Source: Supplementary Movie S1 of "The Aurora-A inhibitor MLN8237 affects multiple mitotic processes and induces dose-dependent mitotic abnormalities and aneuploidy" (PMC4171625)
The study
The authors synchronise U2OS human osteosarcoma cells with thymidine, release them, add MLN8237 at different doses or the solvent DMSO 6 h later, and follow single cells by live microscopy.

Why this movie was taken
It is most likely the DMSO control, the reference for drug-treated cells. Label-free differential interference contrast (DIC), 40x objective, grey scale, single panel; no fluorescent marker. Cells were kept at 37°C and 5% CO2. 37 frames, 5 min apart; the printed clock runs from 0 to 180 min. Scale bar 10 µm. The clock's zero is not defined for this file, so it should not be read as time since treatment. No cell or structure is labelled in the frames.

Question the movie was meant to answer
How do cells under this condition behave if they enter mitosis, with what timing, and what is the outcome for each?

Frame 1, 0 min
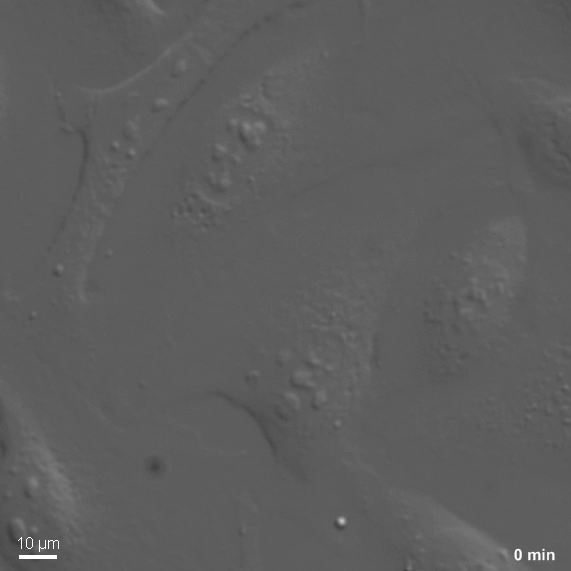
These are human osteosarcoma (U2OS) cells, which grow flat and firmly attached to the dish until they divide. To divide, such a cell normally condenses its chromosomes, dismantles its nucleoli and nuclear envelope, loosens its adhesions and rounds up under a contractile actomyosin cortex. A bipolar spindle then aligns the chromosomes, and once every kinetochore is attached the checkpoint releases anaphase and cytokinesis. Aurora-A supports centrosome maturation and spindle assembly, so the study asks what fails when MLN8237 blocks it. This movie is almost certainly the DMSO control: the other three movies of the set show the drug outcomes their captions describe (three-way division, exit without segregation, tilted division), which leaves this one as the normal sequence and timing. DIC reports gradients in refractive index, so nucleoli, vesicles, cell edges and later dense chromosomes can be followed, but not spindle microtubules or Aurora-A itself.

At this moment the cells look interphase. All those in view are spread, with thin margins and concave, tensioned edges, and none is rounded or carries a metaphase plate. Several nuclei still hold prominent nucleoli. In the enlarged cell these lie as large bodies within a nucleus whose curved border is partly visible, beside a cluster of small vesicles or lipid droplets. Persisting nucleoli argue against late prophase. After thymidine release some cells may be in G2, but DIC cannot separate G2 from S or G1, so which will divide is still open.

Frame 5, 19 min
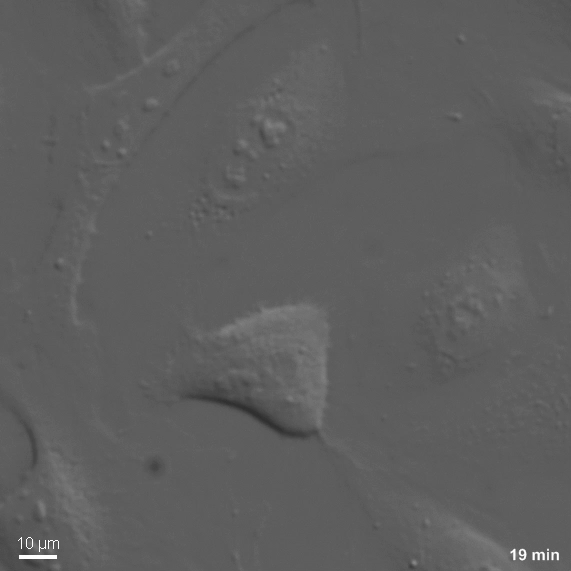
The central cell has abruptly contracted, probably starting mitotic rounding. Until 15 min it stayed spread while its nucleus shifted and its nucleoli remained visible, though fainter. By 19 min it had drawn in its thin margins and piled its cytoplasm into a compact wedge, whose steep edges show that it has thickened. It is not yet round: its corners remain anchored, and one is joined to a thin strand running toward the neighbour below, which could be its own withdrawn margin or the neighbour's process.

Retraction within one 5-min interval suggests that adhesions let go while cortical tension was high. At mitotic entry, Cdk1 is known to promote adhesion disassembly (PMC9106588), and Ect2–RhoA signalling to strengthen the actomyosin cortex (PMC3763371). Here that link is inferred; a migrating cell releasing its rear could also contract suddenly. The distinct nucleoli are no longer recognisable, which fits prophase, but the thicker cell may hide them, and no condensed chromosomes are resolved. The neighbouring enlarged cell keeps its nucleoli and spread shape, so it still looks interphase.

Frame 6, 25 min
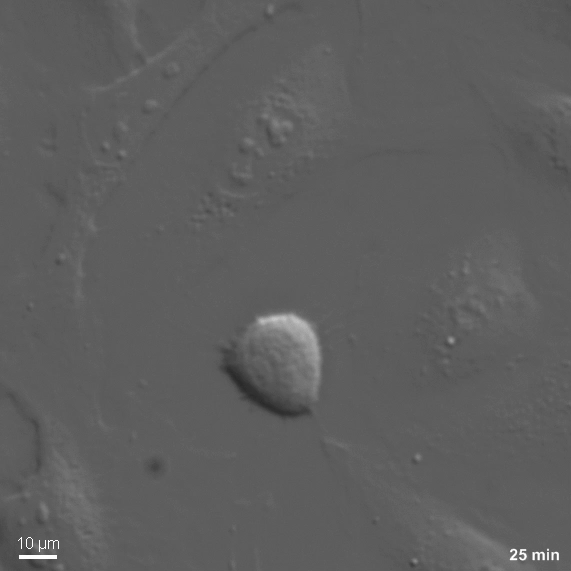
The central cell has now rounded up, which makes mitotic entry much more likely than the release of a migrating cell's rear. Its broad tail, still attached at 19 min, has been pulled in by 10 µm or more while the opposite side barely moved, leaving a compact ovoid about 25 µm across with steep sides. Short spikes fringe the withdrawn edge. These are probably retraction fibres, membrane tethers that in other dividing cells keep a rounded cell anchored and help orient its spindle.

A stiffening actomyosin cortex and osmotic pressure probably drive the rounding. The interior is finely mottled with no recognisable nucleoli or metaphase plate, so late prophase or prometaphase fits, though neither envelope breakdown nor chromosomes are resolved. The strand at the cell's corner now ends bluntly outside it, joined by only a faint thread, so it may be largely the neighbour's process. The enlarged cell keeps its nucleoli and remains interphase.

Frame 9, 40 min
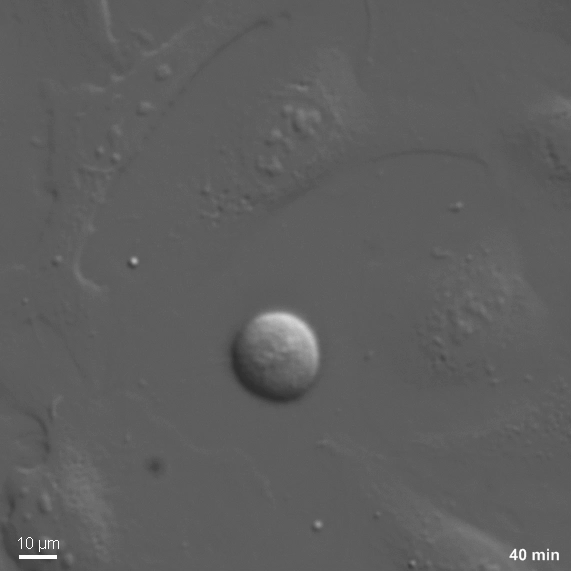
The central cell has completed mitotic rounding and is probably in prometaphase, moving its chromosomes toward the spindle equator. Most of the shape change was over by 30 min, when the corners and most of the spikes had gone. Since then the cell has only smoothed into a near-circle about 23 µm across, as expected if cortical tension and internal pressure have come into balance. A few very faint lines still run outward from its edge, probably remaining retraction fibres.

Inside, the even mottling has given way by 40 min to short, coarse ridges grouped near the centre, with a smoother periphery. These are plausibly condensed chromosomes gathering, but there is no clear plate and organelles could contribute, so alignment is not established.

The thread to the neighbour below is no longer visible while the neighbour's blunt tip persists, supporting the view that this process is the neighbour's own. The enlarged cell keeps its nucleoli and remains interphase.

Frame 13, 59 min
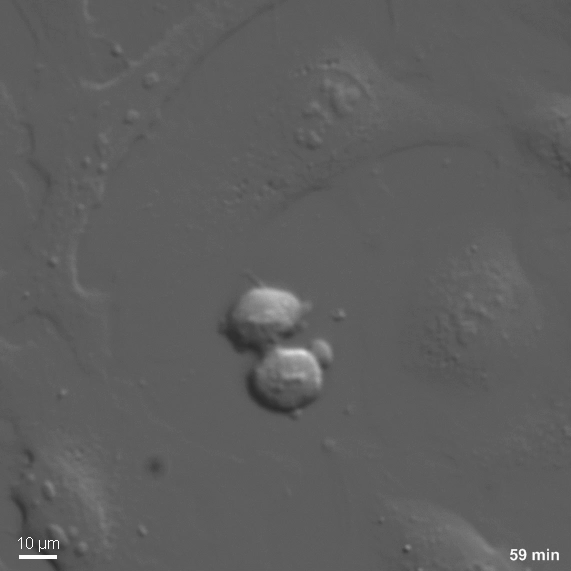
The central cell has left metaphase and is dividing in two, so the mitosis suspected since 19 min is confirmed. It was still round at 55 min, but by then two parallel bars about 6 µm apart crossed its middle, parallel to the later cleavage plane. These are probably the separating chromosome sets in early anaphase, although no plate had been resolved before. By 59 min a deep furrow separates two daughters of similar size, each about 18 µm wide. The lower one holds a bar-like ridge lying across the division axis and the upper one a fainter, roughly matching band, some 16 µm apart, as expected if the sets have been carried toward opposite poles.

So fast a switch fits checkpoint release: APC/C destroys securin and cyclin B, and the anaphase spindle directs RhoA to build an equatorial actomyosin ring. Blebs bulge from both daughters, probably where cortex yields to pressure raised by contraction; in other cells this relieves pressure during cleavage.

Contraction to cleavage took about 40 min, implying a working bipolar spindle, as expected of a control. Abscission is not shown. The enlarged cell keeps its nucleoli.

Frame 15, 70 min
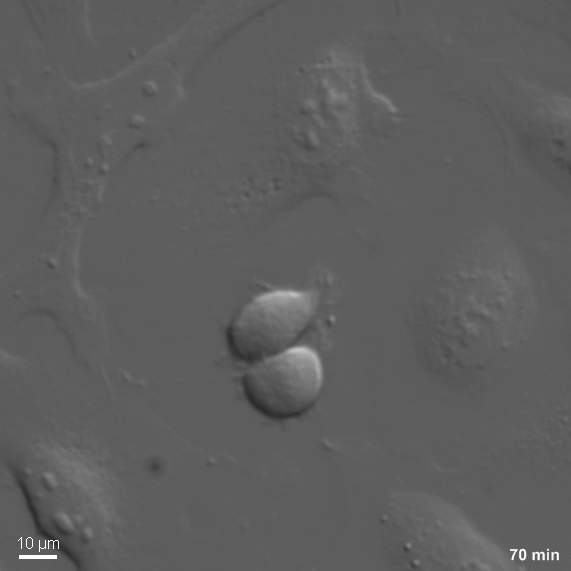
The daughters have passed from cleavage into telophase and early mitotic exit, and one is starting to reattach. By 64 min the blebs had gone, probably because actomyosin reassembled beneath their membranes and pulled them back as contractility eased. By 70 min the daughters press together along a broad contact, and the upper one has drawn out a pointed end with a faint, thin sheet beside it. In HeLa cells kindlin, an integrin activator removed through Cdk1–cyclin B1 at mitotic entry, rises again and gathers in lamellipodia from anaphase (PMC9106588), so returning adhesion and Rac-driven protrusion probably act here. The fine spikes around both could be new filopodia or old retraction fibres. The clear chromosome bar was already gone at 64 min, which fits decondensation, but a focus change could also hide it. No new nuclei or midbody are resolved, so abscission remains open.

The enlarged cell abruptly withdrew its broad side process between 64 and 70 min, leaving a thin strand. Its nuclear border has blurred, though nucleolus-like bodies persist. This resembles the first cell's contraction at 19 min, but migratory retraction remains possible.

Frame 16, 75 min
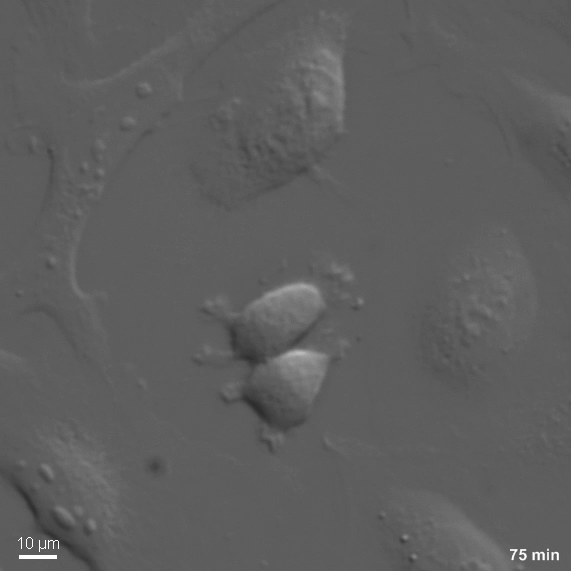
The enlarged cell is now contracting as a whole, which strengthens the case that it too is entering mitosis. It has taken in the thin strand left at 70 min and its broad, concave lower margin. Its cytoplasm is gathered into a thicker mass with one steep, straight side, and a fine tether trails from the lower edge. Losing adhesions on several sides fits mitotic rounding better than the release of a single migratory rear, and repeats the first cell's step at 19 min. Its nucleoli can no longer be told apart from the coarse interior ridges; they may be dismantling or hidden by thickening, so prophase is probable but unproven.

The daughters are reattaching. Both have turned angular, and lobed, ruffled protrusions up to about 8 µm long extend from their outer sides, several near the earlier spikes. Rac- and Arp2/3-driven actin growth, perhaps guided by retraction fibres, probably builds them. The daughters still touch, so abscission remains open.

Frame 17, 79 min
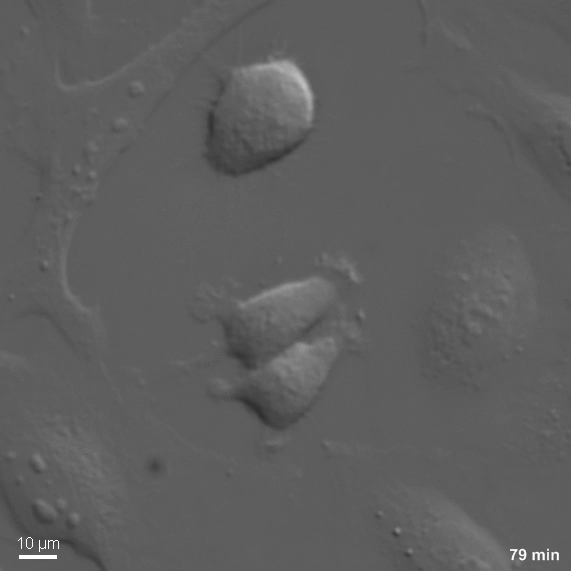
The enlarged cell has rounded up, making mitotic entry much more likely than migratory retraction. Between 75 and 79 min its margins came in from all sides, by about 12 µm at the top, 8 µm at the right and lower edges and less at the left. The thin spread mass became a steep-sided ovoid about 28 by 30 µm. A migrating cell would be expected to release mainly one end. Fine spikes along the top and left edges are probably retraction fibres still tethered to the dish. The first cell took this step equally fast, suggesting a shared programme of adhesion loss and RhoA-driven cortical tightening. Its interior is now finely mottled without recognisable nucleoli, so late prophase or prometaphase is likely, though chromosomes are unresolved.

The daughters keep respreading: both have become longer and more tapered, with thin ruffled sheets at their ends, probably as Rac-driven actin growth and new adhesions flatten them. They remain in contact, so abscission is still unresolved.

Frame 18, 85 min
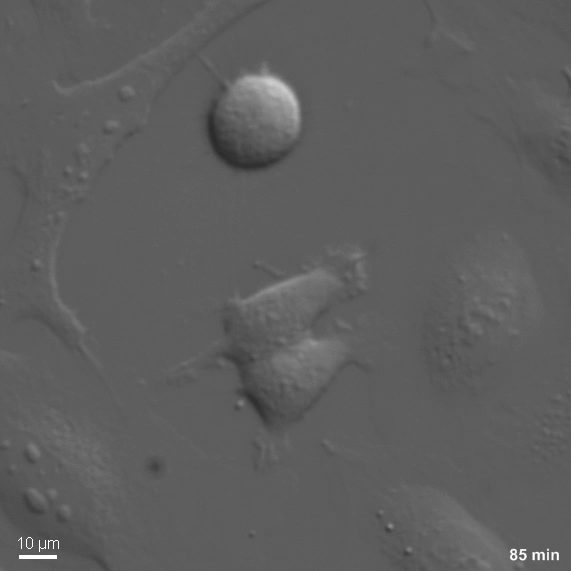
The second cell has completed mitotic rounding, about 10 min after it began to contract as a whole, much like the first cell. Its corners have been pulled in, and the 28 by 30 µm ovoid is now nearly circular, about 24 to 25 µm across. Cortical tension acting against internal pressure probably makes it rounder and taller, so the smaller outline need not mean lost volume. Most of its edge spikes are gone, but one thin tether about 10 µm long and a short spike remain, probably retraction fibres holding it to the dish. Its interior is still finely mottled without a visible plate, so prometaphase is likely but unproven.

The daughters continue to spread: their relief has softened, and ruffles and thin processes extend from their outer ends, fitting actin-driven flattening. Part of their boundary is now indistinct, probably because the thinning cells overlap or press together. Furrow regression cannot be excluded, but a notch and ridge still separate them on one side.

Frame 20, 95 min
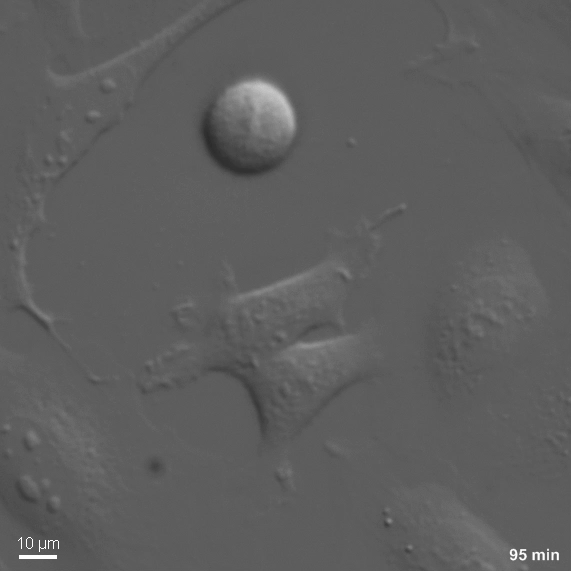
The second cell is probably aligning its chromosomes: by 95 min a narrow, straight ridge about 10 µm long has appeared near the middle of the round cell. It was not distinct at 85 or 90 min, and its place and shape suit a metaphase plate seen nearly edge-on. A bipolar spindle would gather chromosomes this way, but DIC shows neither microtubules nor attachments, so the plate and checkpoint status remain inferred. The cell is still about 24 µm across and has lost its visible tether and spikes, as rounding is maintained.

The daughters have flattened further, revealing granules inside. One thin process now reaches about 20 µm outward, and concave margins between anchored corners suggest that new adhesions are bearing actomyosin tension. Between 90 and 95 min a lens-shaped gap opened along part of their boundary, making furrow regression unlikely. They still touch or overlap beyond it, so a midbody bridge could persist and abscission is unproven.

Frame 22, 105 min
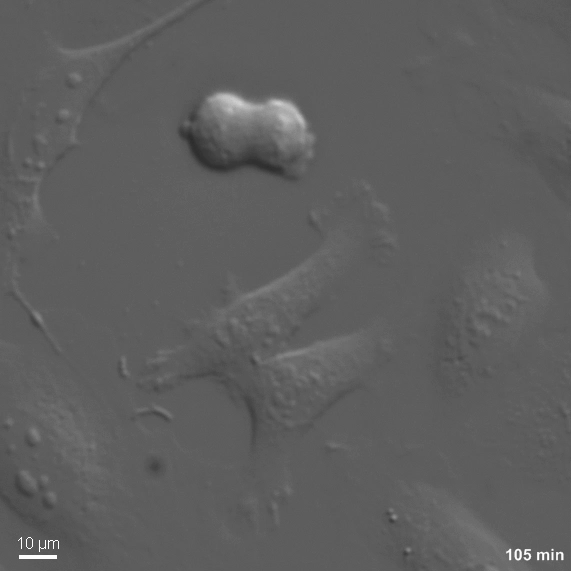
The second cell has aligned its chromosomes, entered anaphase and begun cleavage. By 100 min the ridge seen at 95 min had become a straight line about 13 µm long across the still-round cell. By 105 min it was gone, and a furrow had formed in the same plane while the cell lengthened from about 24 to 32 µm. This makes the ridge very probably a metaphase plate, implies a bipolar spindle, and puts anaphase onset within the last 5 min. The checkpoint was probably satisfied somewhat earlier, since in other human cells cyclin B1 begins to be destroyed once all chromosomes are attached, before they separate (PMC11445581). Anaphase B and the equatorial actomyosin ring probably drive the elongation and furrow, still about 15 µm wide. Blebs cluster at both poles, where pressure probably pushes out weaker cortex; in other cells they vent it. Contraction to cleavage took 30–35 min, close to the first cell's 40.

The first daughters spread apart: the gap now opens freely at one end, and the upper daughter has a broad, ruffled lamella, probably Rac-driven. They still meet at one corner, where a small bead, faint since about 95 min, is now distinct. It lies where a midbody would, but a vesicle or fold could look the same, so abscission remains unproven.

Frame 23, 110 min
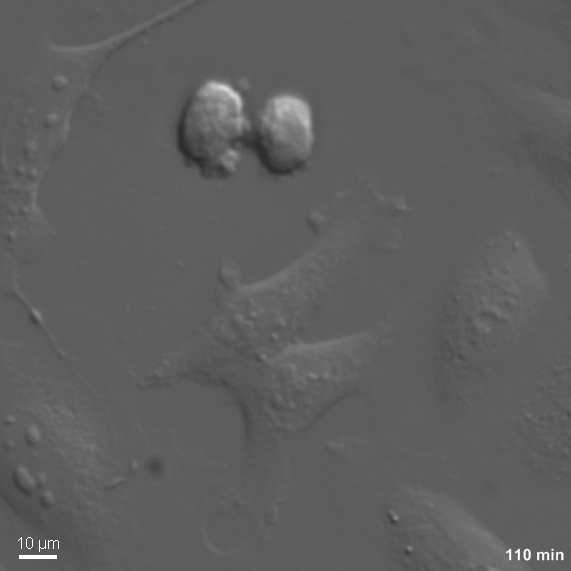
The second cell has nearly completed furrow ingression. Its waist narrowed from about 15 µm to a short bridge a few micrometres thick, leaving two daughters about 4–5 µm apart. The equatorial actomyosin ring probably drove this by constricting against the spindle midzone, which in other cells becomes the midbody. The whole pair lengthened only from about 32 to 35 µm, so this interval was mainly constriction. Both daughters are now longer parallel to the cleavage plane than across it. One looks slightly larger, but DIC does not measure volume.

The blebs at the outer poles have gone, while new ones cluster at one end of the larger daughter and near its inner face. So weak cortex is not fixed at the poles; individual blebs probably retract as actomyosin rebuilds beneath them, while pressure opens others elsewhere. Chromosomes are not resolved, and the bridge argues against abscission yet.

The first daughters keep extending thin, ruffled processes and still meet or overlap at one corner.

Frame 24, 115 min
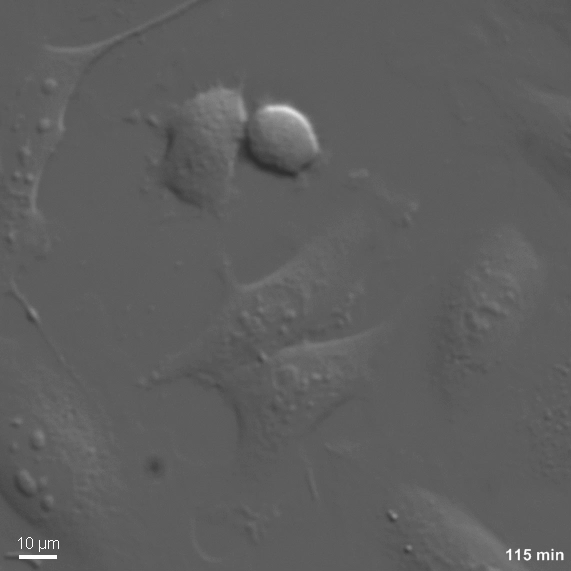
The second cell's daughters have left cleavage, but they are exiting mitosis out of step. The larger one is already respreading: in 5 min it went from a steep, blebbing ovoid of about 16 by 25 µm to a low, angular sheet of about 20 by 32 µm, fringed with fine spikes and small ruffles. Falling Cdk1 activity probably allowed new adhesions and Rac-driven actin growth here, perhaps along leftover retraction fibres. Its sister is still tall and has become rounder and smoother, about 19 µm across, so cortical tension probably still outweighs adhesion there. Both have lost most blebs, as the first pair did, but this spreading began sooner after furrowing.

The daughters now touch, closing the 4–5 µm gap. A sharp boundary persists, which argues against furrow regression, although it hides any midbody bridge, so abscission stays open.

In the upper first daughter, a faint curved outline around granules may be a re-formed nucleus. The first pair still overlap.

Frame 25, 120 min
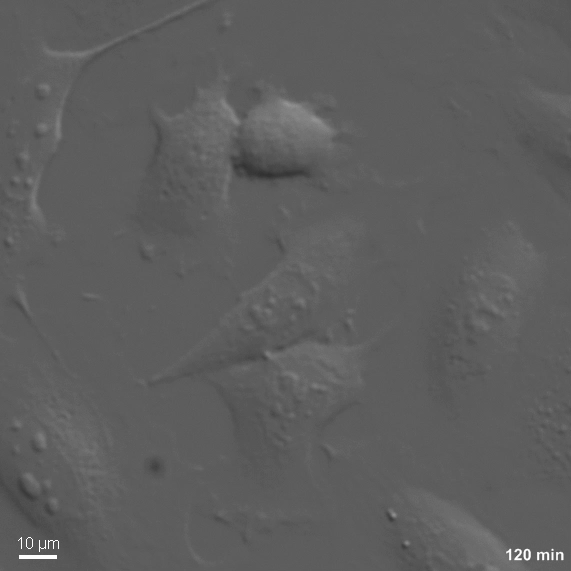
The second cell's daughters are now both respreading: the one that was still tall and smooth has begun flattening about 5 min after its sister, so the difference looks like a delay rather than a failure to exit mitosis. It has widened from about 19 to 25 µm, its relief has softened, and ruffles fringe its outer and upper edges, probably Rac-driven actin as cortical tension relaxes. One steep edge shows that it is still thick. Its sister has thinned into a sheet about 40 µm long, with a pointed corner and concave margin suggesting adhesions under tension. Small knobs lie at their contact, but blebs and midbody remnants cannot be separated here.

The first upper daughter has lost a side process and straightened its margin, probably as an adhesion released. The curved outline persists as an oval, strengthening the case for a re-formed nucleus; most of the round bodies lie at or beyond its rim, so many are probably vesicles rather than nucleoli. The bead at the first pair's contact is still there and could be a midbody, so abscission remains open.

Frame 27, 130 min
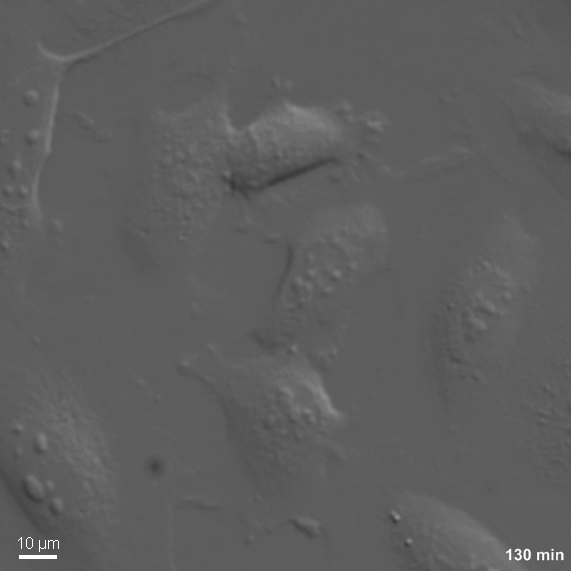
The first pair of daughters is now moving apart as separate crawling cells. By 125 min the upper one had released its long tapered tail, pulling it in by more than 20 µm, and by 130 min its nuclear region had shifted about 17 µm away from its sister, behind a broad, rounded leading sheet. Myosin contraction and adhesion release at the rear, with actin growth in front, probably drive this. The broad contact has shrunk to a small area that still holds the bead, which has shifted with the contact by about 10 µm since 105 min. That favours a midbody held between the cells, so cytokinesis looks near its end but abscission is unproven. The sister has drawn in one side to a thick edge, so respreading is not simply steady.

In the upper daughter the oval outline moved with the cell, supporting a re-formed nucleus, with the round bodies still clustered mainly at and behind its rim.

The second pair keeps its lag: one is nearly flat, while the other has lengthened to about 30 µm but retains one steep edge. Their boundary has blurred, probably from overlap, though a notch persists.

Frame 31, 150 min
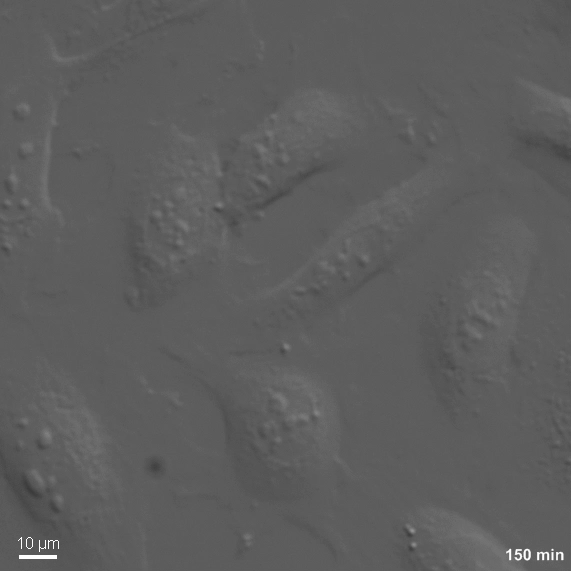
The first pair of daughters has probably finished separating, and both have returned to interphase-like shapes. The upper one kept crawling away and stretched from about 43 to more than 60 µm, into a narrow spindle shape with its nuclear region near the middle. Protrusion at both ends, with adhesions anchoring the tips, probably does this. The bead once at their contact stayed almost in place, and by 145 min both thick cell bodies had left it, as happens to a midbody remnant after abscission. By 150 min a faint line about 13 µm long runs from it beside the lower sister, either a thin cell margin or what remains of a bridge, so a surviving connection or debris cannot be excluded. The lower sister relaxed its thick edge by 140 min, so that contraction was transient.

The second pair has drawn a clear boundary again, weakening the case for furrow regression; a bead on it may be their midbody. One daughter withdrew its upper process and became narrower and longer. Its lagging sister has thinned enough to reveal coarse bodies, though one steep edge persists, so the delay is resolving.

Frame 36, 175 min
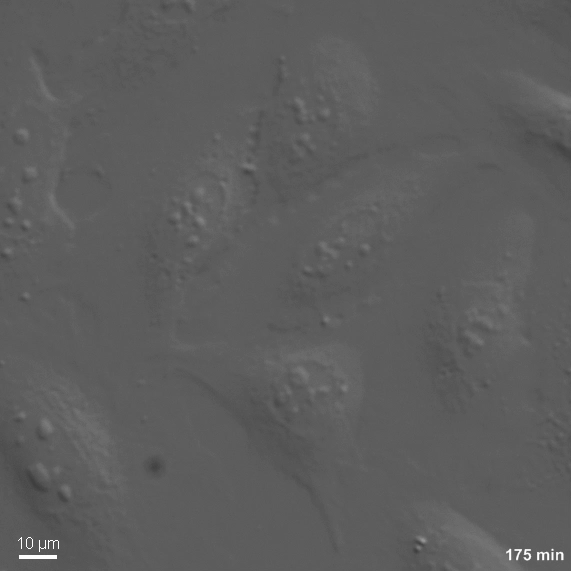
The second pair's lagging daughter has finished spreading, so all four daughters are now flat and both divisions look complete in outcome. From 155 to 165 min it crept away from its sister, tapering to a tip at the bead between them. Its steep edge then softened, and by 175 min it was thin behind a broad, rounded sheet. Actin growth in front and easing tension behind probably drove this. The sisters lie close along a beaded margin, so abscission remains unproven.

The first pair's upper daughter broadened from its narrow spindle shape, and an oval nuclear outline shows beside a cluster of vesicles. Its sister crawled about 9 µm and drew out long processes; its nucleus is clearer, with bodies that may be nucleoli.

The bead between this pair, almost still until 150 min, has since moved about 13 µm, on a course roughly parallel to the sister's crawl and without coming closer to its nucleus. It is probably a midbody remnant carried on a thin cell margin, though a fine tether remains possible.

No other cell in view has rounded.

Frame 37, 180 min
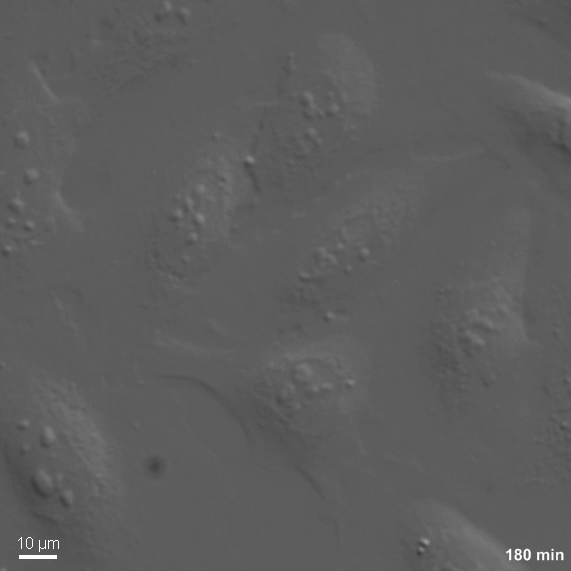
The second pair's daughters are thinning along their shared border, while a probable midbody persists between them. Much of the beaded margin seen at 175 min has faded by 180 min, so most of those beads were probably temporary ruffles or margin folds. One bead stays within about 2 µm of its earlier place and now carries a distinct strand about 8 µm long, perhaps a remaining bridge or a folded edge, so abscission is still unproven. The left daughter's lower process is no longer visible, having been withdrawn or become too thin for DIC.

The first pair's lower daughter has redrawn its nearly straight margin as a sharper, concave arc between two extended ends, which fits adhesions at the tips bearing renewed actomyosin tension. The bead between this pair moved about 1 µm further the same way, so its drift is slowing but has not reversed.

No other cell has rounded. Both observed mitoses therefore ended in two spread daughters, with 30–40 min from contraction to cleavage and no prolonged arrest. This supports working bipolar spindles and fits the DMSO control: in the drug-treated movies of the set contraction to division or exit takes about 50 min to more than 110 min, and the outcome is abnormal. It does not prove accurate chromosome segregation.

